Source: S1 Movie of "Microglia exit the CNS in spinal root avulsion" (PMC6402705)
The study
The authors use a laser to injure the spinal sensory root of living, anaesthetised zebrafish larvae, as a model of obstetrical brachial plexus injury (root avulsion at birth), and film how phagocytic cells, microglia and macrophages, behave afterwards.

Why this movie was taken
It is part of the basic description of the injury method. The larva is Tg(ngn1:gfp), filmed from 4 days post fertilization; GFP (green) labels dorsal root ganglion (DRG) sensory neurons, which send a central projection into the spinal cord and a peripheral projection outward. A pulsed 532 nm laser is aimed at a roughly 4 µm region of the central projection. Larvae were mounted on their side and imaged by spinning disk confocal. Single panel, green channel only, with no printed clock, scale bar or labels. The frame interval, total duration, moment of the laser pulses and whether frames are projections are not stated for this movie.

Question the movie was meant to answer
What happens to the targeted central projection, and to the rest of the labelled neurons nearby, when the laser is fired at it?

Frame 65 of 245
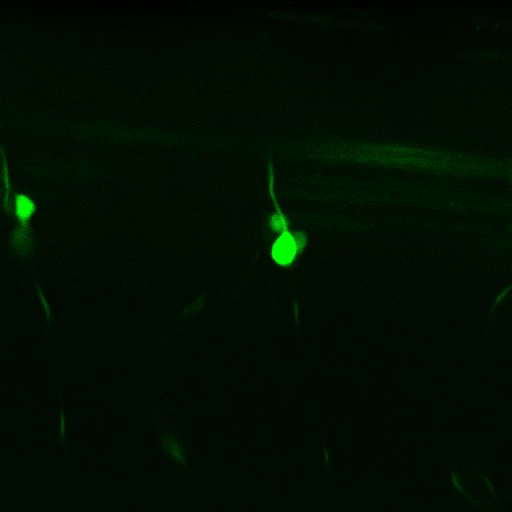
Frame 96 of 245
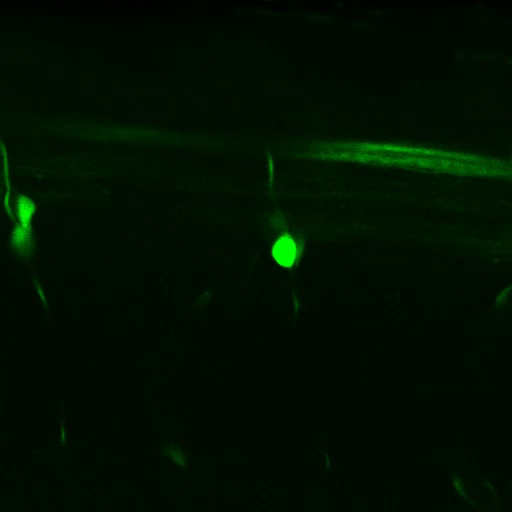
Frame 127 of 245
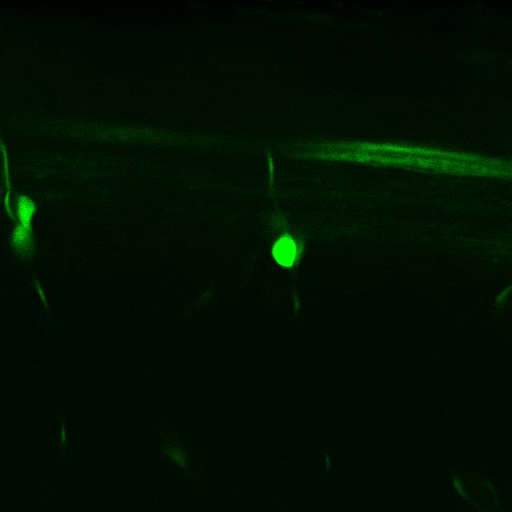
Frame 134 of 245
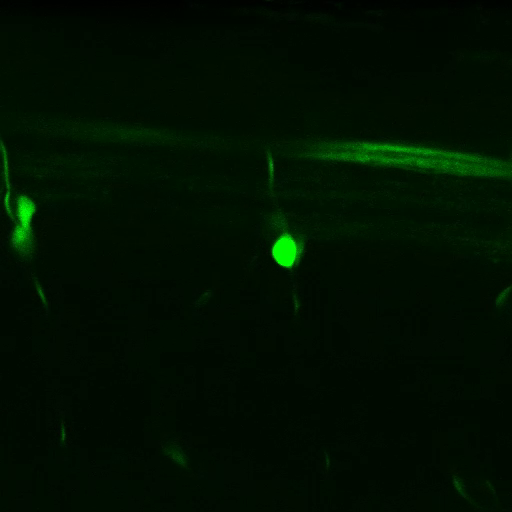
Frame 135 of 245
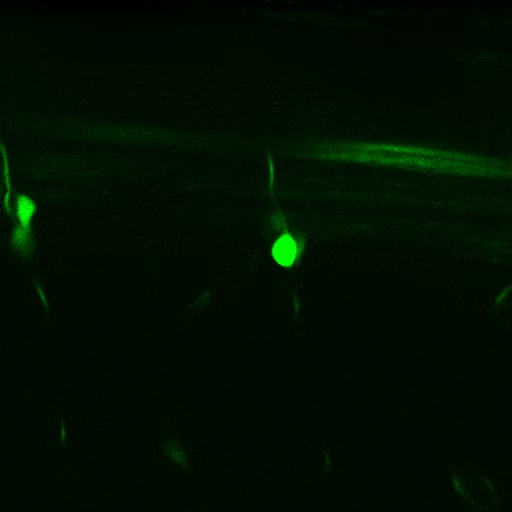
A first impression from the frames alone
Two internal depth gauges disagree after the hit, so the cut is less certain than it looks. Seen: in earlier sweeps (frames 65 and 70) the upper soma was fully bright only when the tract had almost disappeared, and in that shallow view the targeted axon was also just a short faint stub at the upper soma. At frame 223 the upper soma is as bright as in that shallow view, yet the tract is still faintly visible, as in frame 65, when the axon was clear. Inference: the relative depth of ganglion and tract has changed, so the ganglion has probably shifted medially or rotated. The tract is then no longer a safe depth reference for the root. Severance remains the likeliest reading because the loss is abrupt and lasting, but part of the missing axon could lie out of focus. The stub's new tilt fits a rotated ganglion too.

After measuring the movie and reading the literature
Focus shifted, but the root is still gone
When the laser hits, the focus and tissue shift so that depth cues briefly disagree, but in all 23 frames afterwards the nerve fibre is fainter than in any of the 172 frames examined before, so poor focus is unlikely to explain its loss.

The test that would settle this, a focus stack after the hit, was not filmed and cannot be run. This is one larva and one hit.

The movie shows a sensory ganglion whose axon to the spinal cord disappears between frames 222 and 223. The first reader noticed that the upper soma and the sensory tract then point to different depths, and suspected that the ganglion had rolled, hiding part of the axon.

The operator had swept focus through the same field in frames 50-75, which gives a calibration. The disagreement is partly real. In frames 223-235 the tract is about 1.5-2 times brighter than in pre-hit frames where the neighbouring ganglion looked the same; by frames 240-245 it agrees again. My first, wider tract window missed this. Two points weaken the reader's inference. The upper soma is saturated, and in five pre-hit frames it was just as bright with the tract visible. And the unhit neighbour disagrees with the tract as well, so the mismatch is not peculiar to the hit ganglion. A moved tract or tilted field fits better, but this is inferred.

The axon loss does not depend on which gauge is trusted. The tract at frame 223 resembles frame 73, where the axon ridge was 87 counts; the neighbour resembles frame 71, where it was 39; even the shallowest views, frames 69-70, gave 14-15. After the hit it is 2.1-5.9 in 23 of 23 frames. All 172 of 172 pre-hit frames from 51 to 222 are at 12.1 or more. Frame 50, during a focus move, reads 4.3 and is the one exception. Defocus is therefore an unlikely main cause. A cut is more likely than bleaching because the stub swings and then fades, but bleaching was not directly tested.

Some deformation of the hit ganglion is seen. It moved about 8 px left and down, and its soma axis tilted in the image plane from about -12 to -25 degrees, beyond pre-hit scatter in 21 of 23 post frames; frame 223 itself is within scatter. Late lower-soma matches read about 2 units shallower than the neighbour, which could mean slight medial drift, though these matches are poor. The cause is untested.

The paper reports severance, with z-projections in Fig 1B and profiles in S1 Fig; Fig 2A shows an intact root only. The nearest opened paper, PMC6996490, describes retraction to the soma. What remains is a technical caution about using the tract as a depth gauge just after the pulse. Interest is low.

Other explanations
1) Hit ganglion rolled or moved medially and the axon is out of focus. For: tract mismatch in frames 223-235; late lower-soma index; in-plane tilt. Against: the unhit neighbour shows the same mismatch; axon signal below 172 of 172 pre-hit frames; the stub goes on fading to frame 245 after the tract mismatch has gone. As main cause of missing axon about 5%; as a small contribution about 25%.
2) Tract moved laterally, or the field tilted, at the hit. For: both ganglia disagree with the tract, and its brightness changed unevenly along x. Against: no depth data. About 60% as cause of the mismatch.
3) Bleaching without a cut. For: pulsed laser on GFP; the pulse itself is not visible in the movie. Against: stub tip moves from x about 270 to 258 at once and to 252 later, and fades. About 12%.
4) Whole-field refocus alone. Against: axon clear at matched focus before the hit. About 1%.

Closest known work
PMC6996490 (passages opened) is nearest: same lab method (532 nm pulses, 1 um lateral offset); lesioned DRG axon retracts to the soma within 1 h. Same: loss of the central axon and a retracting stub. Different: later times, no depth-gauge or ganglion-tilt analysis in the passages read. PMC6402705 (opened): source, severance shown by z-projection. PMC2726581 (passages opened): confirms zebrafish axotomy by a post-cut stack; different neurons. Left as new: only the small gauge mismatch and the in-plane tilt in one larva. PMC3780720, PMC6362287, PMC3590135 seen as search results, not opened.

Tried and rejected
Upper-soma template matching failed once the soma moved (errors above 1000) and was discarded. Upper-soma peak saturates and was dropped as a fine gauge. My wide tract window hid the mismatch because it included the darkened part near the hit; replaced by x=380-500. Peripheral-axon and right-edge matches were degenerate. Bleaching as cause of tract dimming rejected: 49-51 over frames 81-134. Tilt at frame 223 alone is within pre-hit scatter and is not claimed.

